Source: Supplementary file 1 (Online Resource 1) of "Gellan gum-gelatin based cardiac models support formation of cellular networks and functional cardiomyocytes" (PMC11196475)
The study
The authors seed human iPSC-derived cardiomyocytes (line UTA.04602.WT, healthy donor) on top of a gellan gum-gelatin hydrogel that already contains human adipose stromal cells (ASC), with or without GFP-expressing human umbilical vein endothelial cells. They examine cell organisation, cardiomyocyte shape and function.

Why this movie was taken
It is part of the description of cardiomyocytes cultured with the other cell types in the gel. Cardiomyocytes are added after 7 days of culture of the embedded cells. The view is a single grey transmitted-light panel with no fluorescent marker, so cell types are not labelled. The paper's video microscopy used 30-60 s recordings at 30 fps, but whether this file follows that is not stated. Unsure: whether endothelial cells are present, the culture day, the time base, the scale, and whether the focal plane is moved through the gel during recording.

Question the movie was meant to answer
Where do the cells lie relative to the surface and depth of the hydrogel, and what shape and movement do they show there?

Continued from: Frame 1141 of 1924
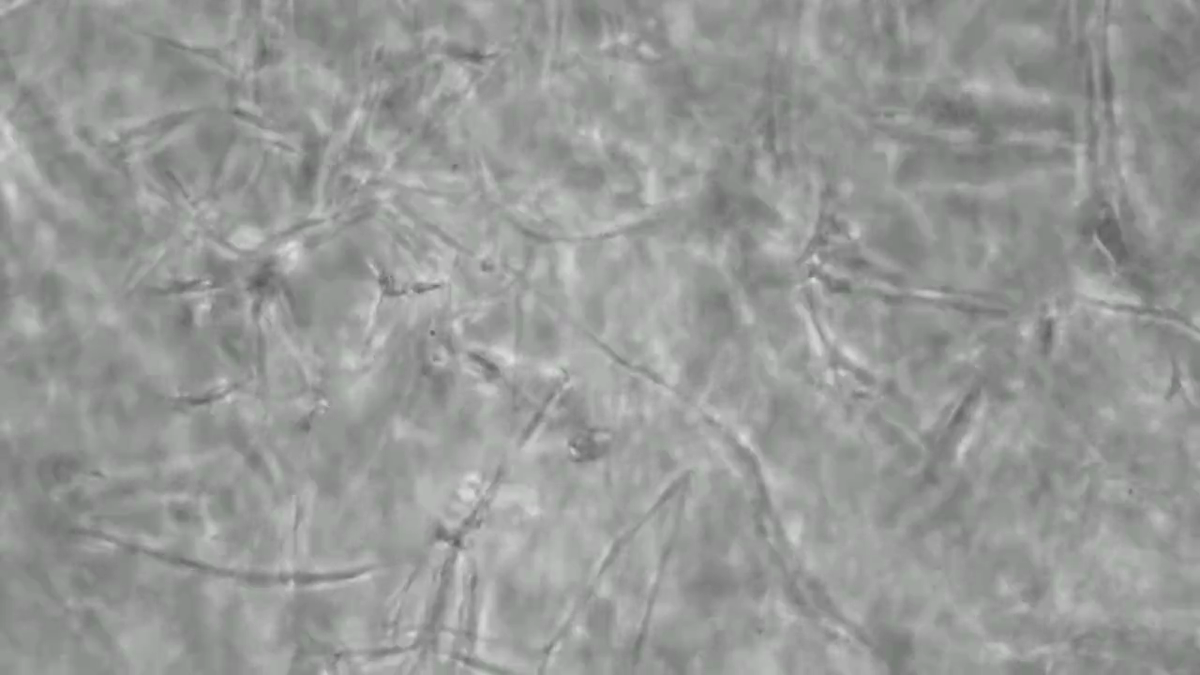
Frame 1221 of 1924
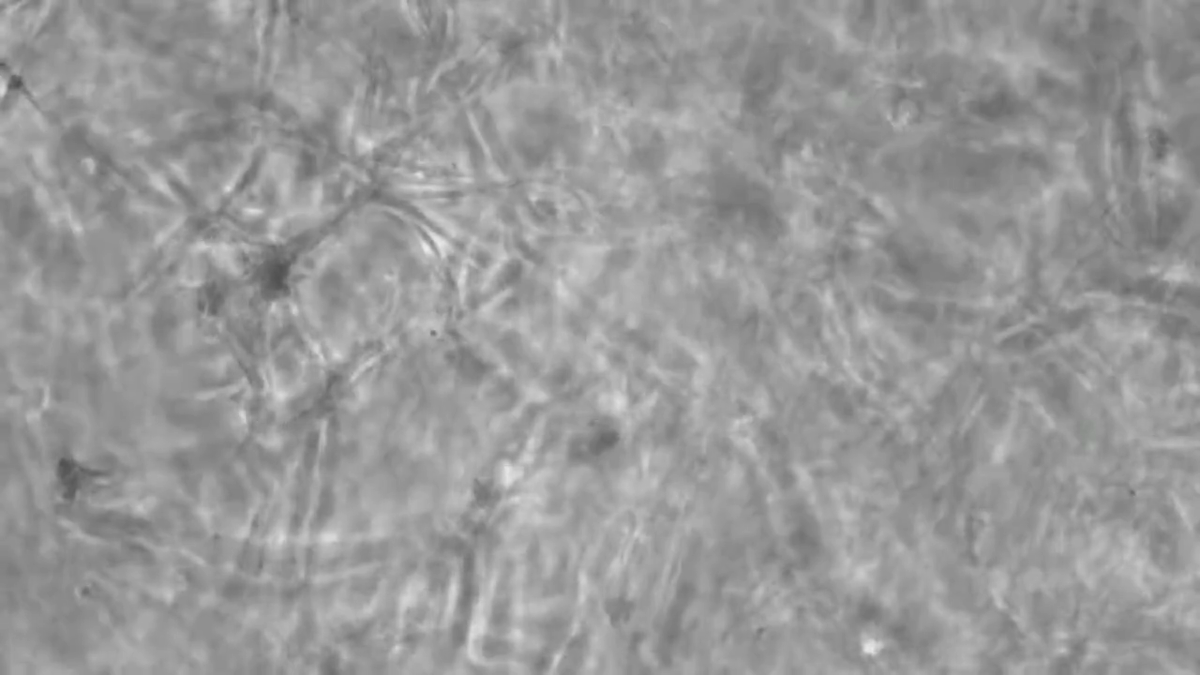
The cells keep moving with the beat as focus returns through the left-hand mesh, and the reverse pass now shows how one cell is built in depth. At frame 1141, during a pull, only a forked tip is sharp inside the opening. Its stem then comes into view down to the lower node, and by frame 1168 a single thin process continues below that. This is probably one branched cell sloping through the gel, with its arms reaching different anchor points, so the "short branched process" of frame 857 was likely one arm of it.

The tissue lies at rest with little focus change between about frames 1168 and 1189. A contraction then carries the mesh by about 0.6% of the field width, peaking near frame 1197, and it relaxes by about frame 1217. This beat comes slightly late, about 52 frames after the last, so the rhythm is not perfectly even. By frame 1208 the single process splits into two edges and the rounded loop of frame 721 reappears, supporting my view that both were partly effects of focus. The right-hand node and long strand fade meanwhile.

Long arms shared between junctions fit spread stromal cells under tension, though endothelial cells remain possible.

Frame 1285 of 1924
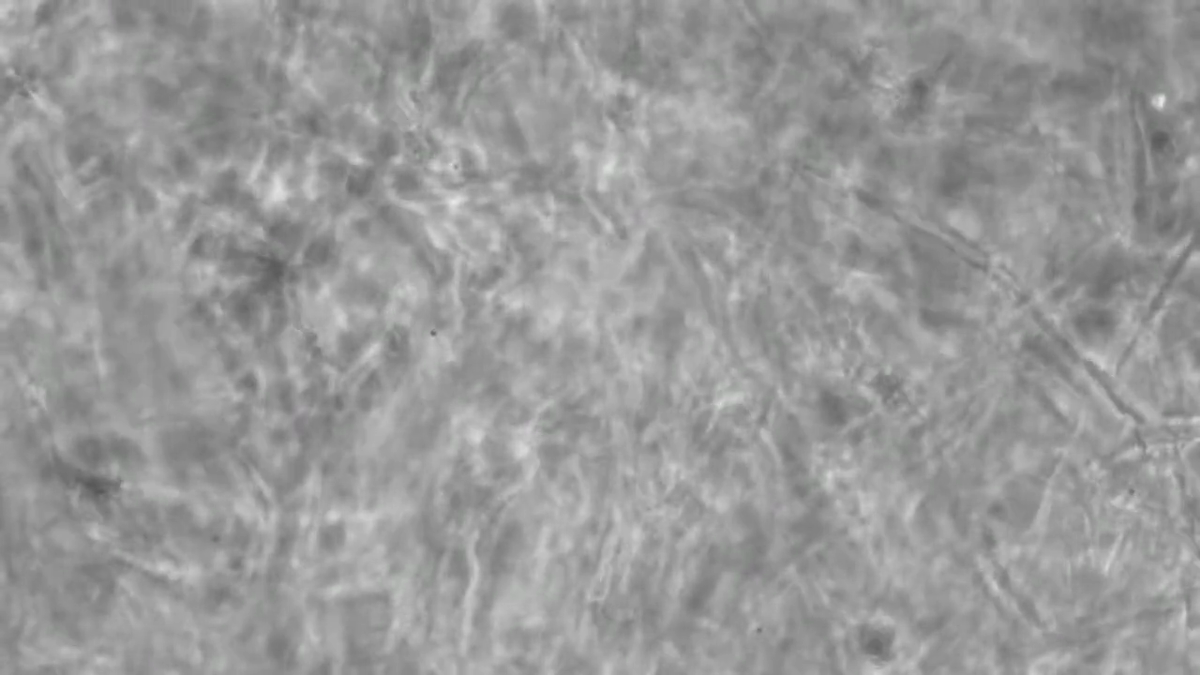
The cardiomyocytes probably fire one beat early here: after an ordinary pull near frame 1237, the tissue has only partly relaxed when a second, smaller pull begins near frame 1257, about 24 frames later instead of the usual 44. It peaks near frame 1265 at roughly half the size and relaxes by about frame 1281. A premature beat is often weaker because the sarcoplasmic reticulum has had less time to refill and its release channels to recover. A nudge to stage or focus remains possible, but the direction and the slower return resemble the other beats.

The return pass meanwhile brings back the open, strut-built layer of frame 669, so this network has held its shape through both passes. The left-hand mesh loses its edges from about frame 1242, leaving its upper node as a diffuse dark patch. On the right, the V-shaped pair at lower right sharpens first, by about frames 1253 to 1264. The long oblique process then emerges, clearest near its junction at frame 1274 and along its upper stretch by frame 1285. That reverses the forward order and supports a slope through the gel. Its straightness and shared junction still suggest a cell held under tension, probably stromal. The lower round body turns from bright to dark-centred again, as a refractile cell would through focus.

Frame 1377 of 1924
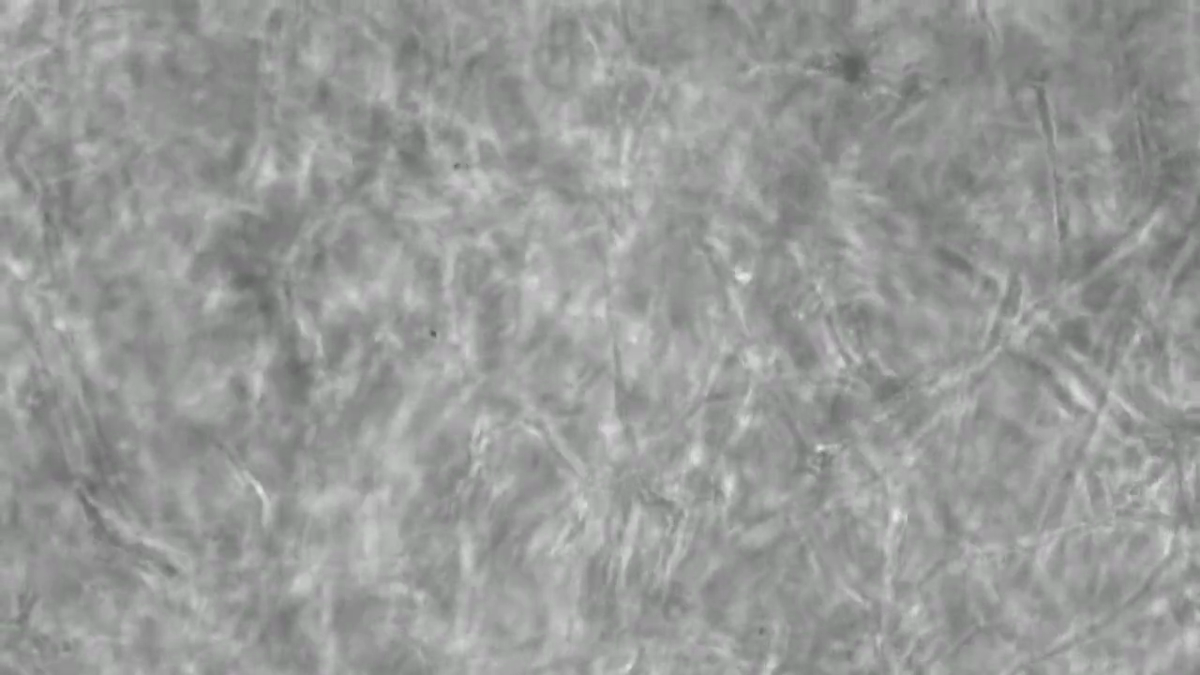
The beat continues as the return pass reaches a denser, more interlaced layer, with overlapping cells probably bracing one another and the gel. After the early beat the tissue rests until about frame 1301, is pulled near frame 1309, about 48 frames after it, and pulled again near 1357. The rhythm has therefore resumed at close to its former spacing. Each full-sized pull moves the network by about 0.7% of the field width, a little more than in the mesh just left behind.

The long oblique process softens near its junction by frame 1316, while its upper stretch remains traceable until about frame 1331, as expected if it slopes through the gel; the contraction near 1309 adds to the abruptness. The round body blurs away over the same steps.

A thin, straight process sharpens beside that junction by frames 1316 to 1331. By frame 1377 a long band crosses other processes on the right, a straight vertical one lies above, and a dark, branched node resolves near the top, probably a spread cell body with its arms. The short process beside the left margin also returns, as near frame 587, so the layer order repeats.

In lower centre, fine processes form a fan, perhaps aligned by shared tension. Stromal cells fit best, but endothelial cells or cardiomyocytes remain possible.

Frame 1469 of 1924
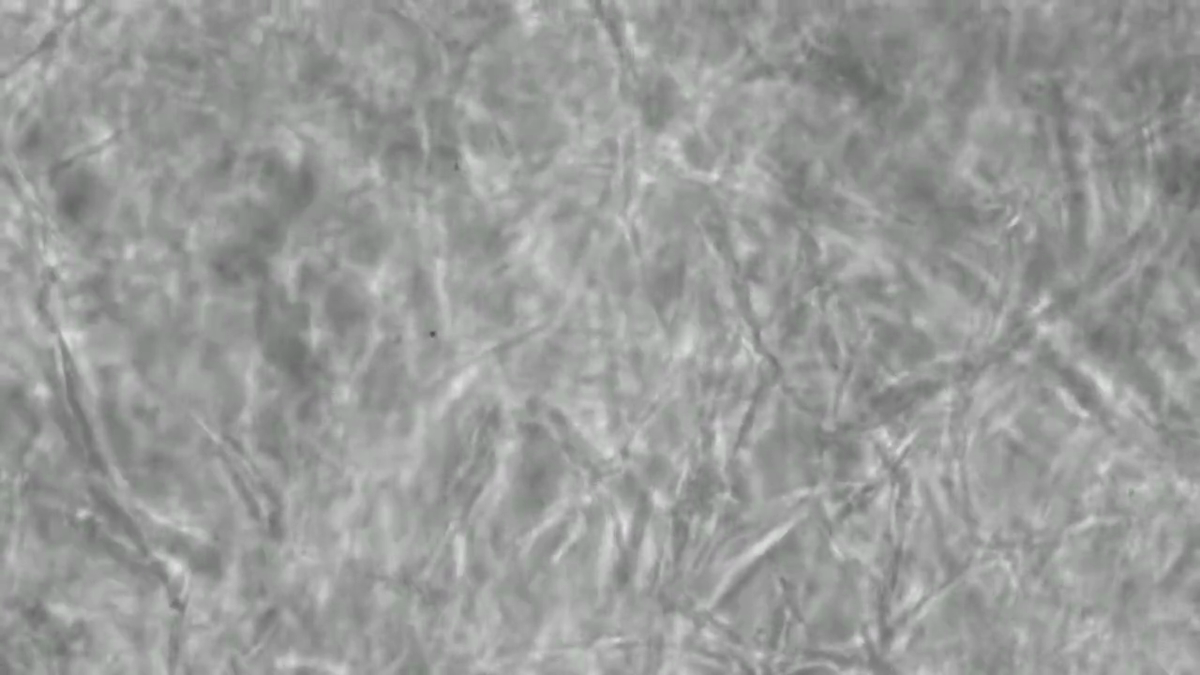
The cells move with two more beats, near frames 1405 and 1449, as the return pass reaches the crowded, interwoven layer last seen near frame 457. Each pull now shifts the network by about 0.8 to 0.9% of the field width, so movement as well as cell density rises from the sparse, round-cell layer toward this end. That is what would be expected if the contracting cardiomyocytes lie at or beyond the crowded end, which would make it the seeded surface, although depth direction is not shown directly.

Beside the left margin, the short process sharpens around frames 1408 to 1423, then splits into two blurred edges. The long curved process next to it gains a clear outline by frame 1454, near the peak of a pull, and by frame 1469, as the tissue relaxes, can be followed down to a branch point. This reverses the outward order, so they are probably two neighbouring cell arms at different depths.

The dark node near the top fades as a kinked process near the centre and a branched junction at lower right resolve, with a spindle-shaped body beside it. The long right-hand band sharpens, then broadens without shortening, so it is probably carried rather than contracting itself. Overlapping stromal cells fit, with seeded cardiomyocytes possible.

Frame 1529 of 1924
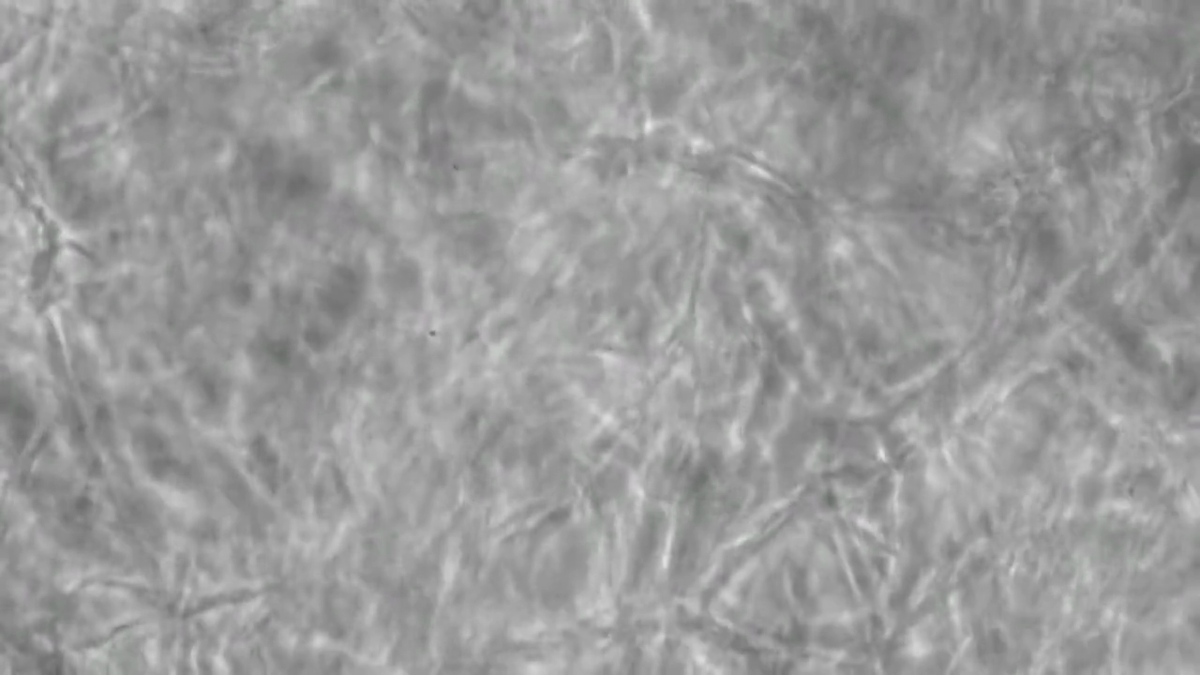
The cardiomyocytes appear to pause for longer than usual here: after relaxing by about frame 1477 the tissue stays without a pull until about frame 1513, so this beat comes some 68 frames after the last, against the usual 44. Spontaneous pacing has therefore slowed for one cycle, perhaps because a pacemaking cell fired late or its impulse failed to spread. The beat that follows is full-sized, moving the network by about 1% of the field width by frame 1521.

During the quiet spell, the return pass drifts toward the layer of frame 425. From about frame 1479 to 1509 a junction above centre sharpens, with one thin process running down from it, and the long process then emerges toward the right, clearest near frame 1509. The fast step to frame 1519 is mainly the contraction: the thin process blurs, the kinked one broadens and the star-like cell at lower left appears. Recovery of these cells supports the abrupt change near frame 425 being a focus move, not remodelling.

Along the left margin, detail passes from the lower branch point to a granular node higher up, probably a cell body whose process slopes through the gel. The lower right strut persists throughout, bracing a triangular, gel-filled gap with its neighbours. Tensioned stromal cells fit best, though other identities remain possible.

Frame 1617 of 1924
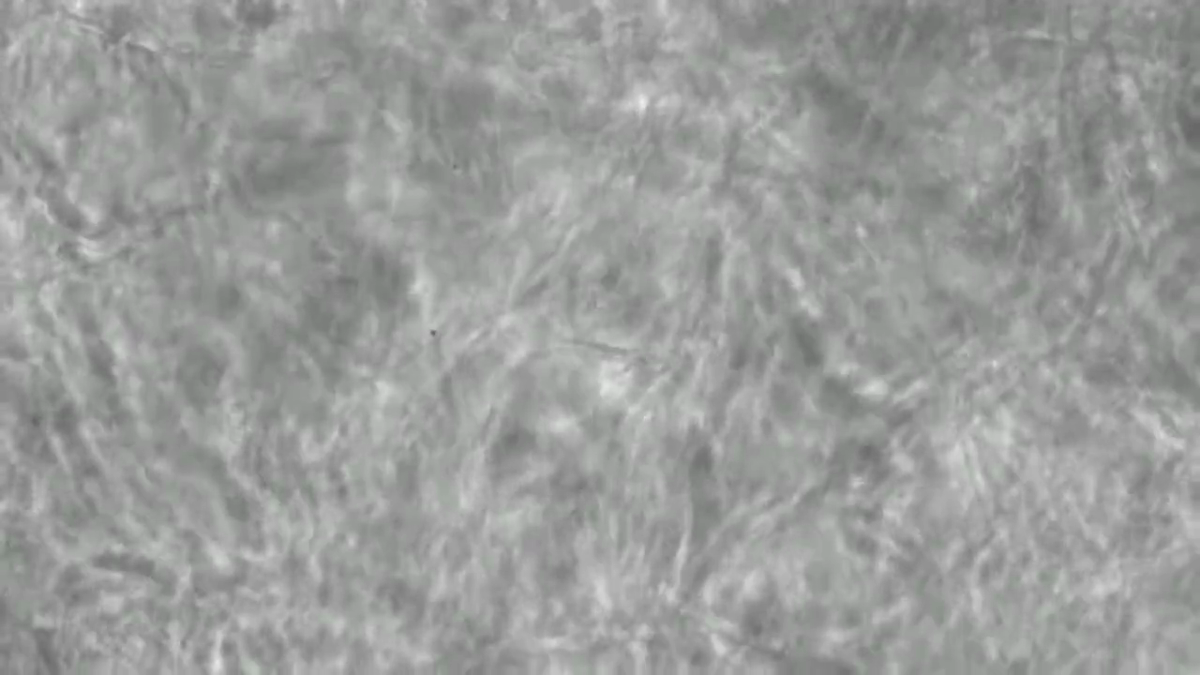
The cardiomyocytes return to a steadier rhythm, with pulls near frames 1565 and 1609, as focus moves past the frame 425 layer into the crowded one where the movie began, probably filling in the depth that was skipped then. Each pull again moves the tissue by about 1.1% of the field width, as it did in the opening layer and twice as far as in the sparse, round-cell one.

Until frame 1558 the tissue rests and changes little: a side arm sharpens on the long process above centre, making it a branched cell, and the lower right strut still joins its triangle. The triangle loses its edges by frame 1573, at the height of a pull, and does not recover at rest, so focus has moved on too. A short, thin process near the centre is clearest in the relaxed tissue at frames 1588 to 1602.

By frame 1617 the long process and the star-like cell at lower left have blurred, and a curved process resolves at upper left. The strut survives as a thinner line, as it did during pulls in the opening layer.

Fine, closely packed texture now replaces most open struts, so cells here probably overlap tightly. The wide movement suggests that beating cardiomyocytes are among or near them, but packed stromal cells could be carried along and look similar.

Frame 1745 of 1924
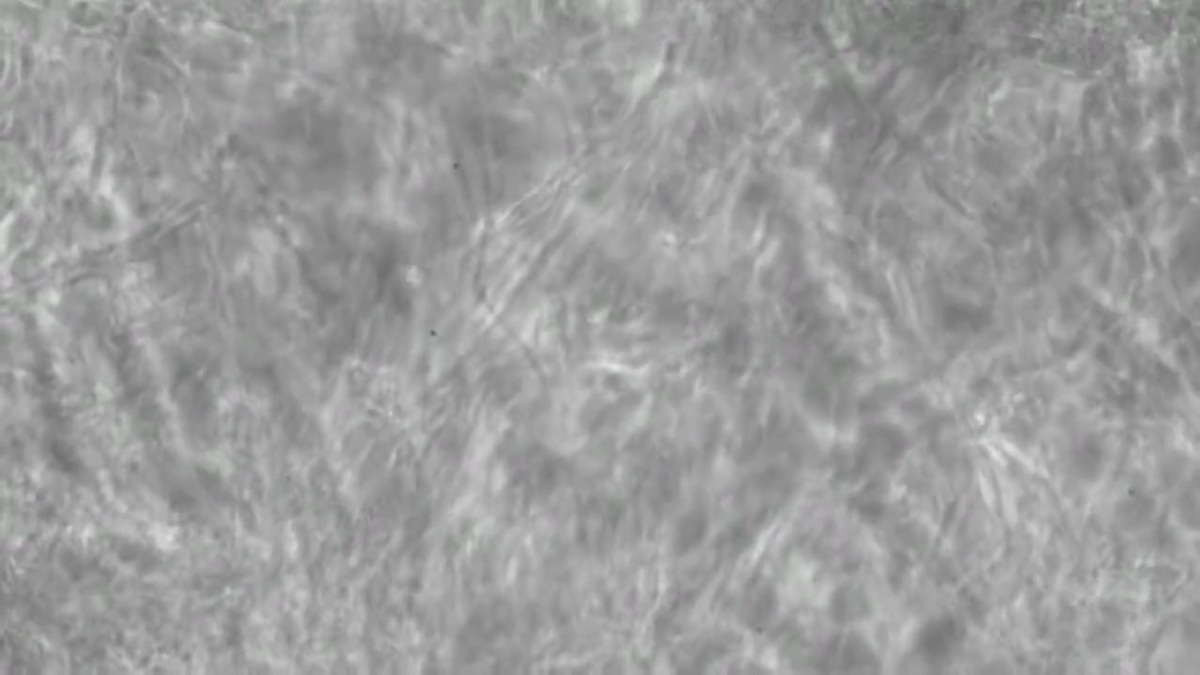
The cardiomyocytes are pulling on a continuous, felt-like sheet of narrow, closely packed processes, with contractions near frames 1657 and 1701 and another starting at frame 1745. Each moves the sheet by about 1.1 to 1.3% of the field width and is followed by recoil. The lower right strut is crisp at frame 1638, weak at 1660 and partly recovered by 1681, because it is displaced by the pull near 1657 and eases back.

Focus also passes beyond the layer where the movie began, which it matches best before about frame 1640, into a similar but different one further out. At upper left the curved process gives way to a straight one, clearest around frames 1681 to 1702, which then softens without retracting. In the relaxed tissue at frames 1724 to 1741, fine parallel processes resolve left of centre and a small fan of straight ones on the right.

Neighbouring cells probably align through contact and shared tension, and the crowding suggests an interface where cells collect. The movement grows toward this end, as expected if it is the gel surface with seeded cardiomyocytes on it. Cardiomyocytes on endothelial and fibroblast networks elsewhere become elongated and aligned (PMC5595750), so narrow cells here could be either type; no striations are resolved.

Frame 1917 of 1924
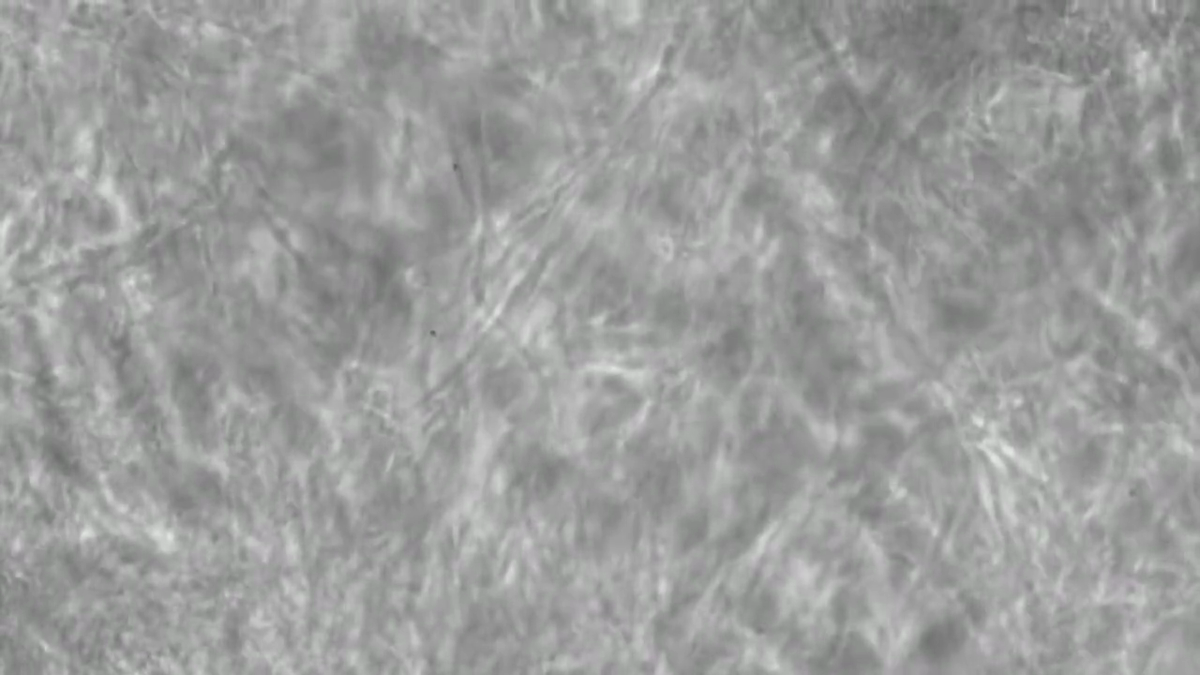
The cardiomyocytes beat strongly and regularly in this outermost layer, pulling the crowded sheet four times, near frames 1749, 1793, 1837 and 1885, about every 45 frames. The fan of processes on the right shifts and its strands draw out, the wavy process near the centre becomes a hook, and a straight process at the left margin sharpens. Each time the sheet relaxes within about 30 frames to nearly the same form, as at frame 1917, because gel and matrix recoil elastically when the sarcomeres let go.

These are the largest pulls of the movie: typically about 1.3% of the field width and over 2% in places, against about 1.1% in the opening layer and 0.5% in the sparse, round-cell one. Focus hardly changes now, so refocusing is not the cause, and the uneven reach argues against stage movement. The strongest source therefore probably lies at or beyond this end, which would make it the seeded surface and put the round cells deeper.

The whole field peaks together at this sampling and moves mostly in one direction, so much of the tissue seems to be carried toward cells contracting outside the view or above it. Large, synchronous beating areas were also reported when such cardiomyocytes were grown on endothelial and fibroblast networks (PMC5595750). Contracting cells cannot be told from stromal cells carried along.

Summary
Cardiomyocytes beat throughout this movie and pull rhythmically on a three-dimensional network of spread cells, probably stromal cells held in the gellan gum-gelatin gel. About 43 contractions occur, mostly 40 to 48 frames apart; each pulls the tissue one way within 8 to 12 frames and lets it recoil more slowly. It began in a crowded sheet of narrow processes (1 to 394) with nine such beats and no other lasting change. Focus then moved quickly (405 to 441) into separate, branched cells, passed struts and nodes (613 to 857), and paused in a sparse layer of compact round cells (1041 to 1074). On the return, the same branched cells, struts and loops reappeared in reverse order (1108 to 1529), which rules out growth or dismantling as the main cause. The opening sheet returned by about frame 1617, and focus ended in a further crowded layer (1745 to 1917), where pulls were largest. One probable early, weak beat (near 1257) and one long pause (1449 to 1517) broke the rhythm. At 30 fps the movie would last about 64 s, at roughly 40 beats per minute, but its time base is unstated.

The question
The movie answers this partly. It shows clearly that cells occupy many depths: dense, felt-like sheets at one end (frames 1, 1745, 1917), long branched cells and tensioned struts between (613, 857, 1141, 1469), and fewer spread cells with small round ones at the other end (1041 to 1074). Every layer moves with the beat, by about 1.1 to 1.3% of the field width in the crowded sheets, 0.6 to 0.9% in most of the strut and mesh layers and 0.5% among the round cells. The crowded end is therefore probably the seeded surface, nearest the contracting cells, but depth direction, scale and cell identity are not shown. Cardiomyocyte shape cannot be assigned, because the tissue is carried along together and no striations or markers separate the cell types.

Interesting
First, round cells are most evident in the layer farthest from the crowded sheet (1041 to 1074). Fibroblasts stay round in gellan gum without gelatin and spread more when gelatin is added (PMC7985381), so adhesion might be limiting there; low oxygen or nutrients, or cell death, could also explain it. I am fairly sure of the pattern but unsure of the cause. Live/dead staining with stromal markers, a hypoxia probe and varied gel thickness or gelatin content would test it.

Second, beating movement falls by more than half from the outermost crowded layer to the sparse one, and its direction turns by a large angle on the way. The decline was seen on the way in and reversed on the way out, so I am fairly sure of it. Single processes that slope through several layers and meet at shared nodes (641 to 669, 1274 to 1285, 1141 to 1168) could carry the pull inward, but so could the gel itself, and a fixed gel base could damp it. Bead tracking at known depths, laser cutting of one strut and blebbistatin would separate these.

Third, the rhythm was steady for most of the movie, then showed a slightly late beat (1193), a probable early, half-sized one (near 1257) and one interval of 68 frames (1449 to 1517). Late or blocked pacemaker impulses could do this. I am confident of the long interval, less so of the early beat, because focus was being moved by then. Longer fixed-focus video with calcium or electrode recording would show whether such irregularity recurs.

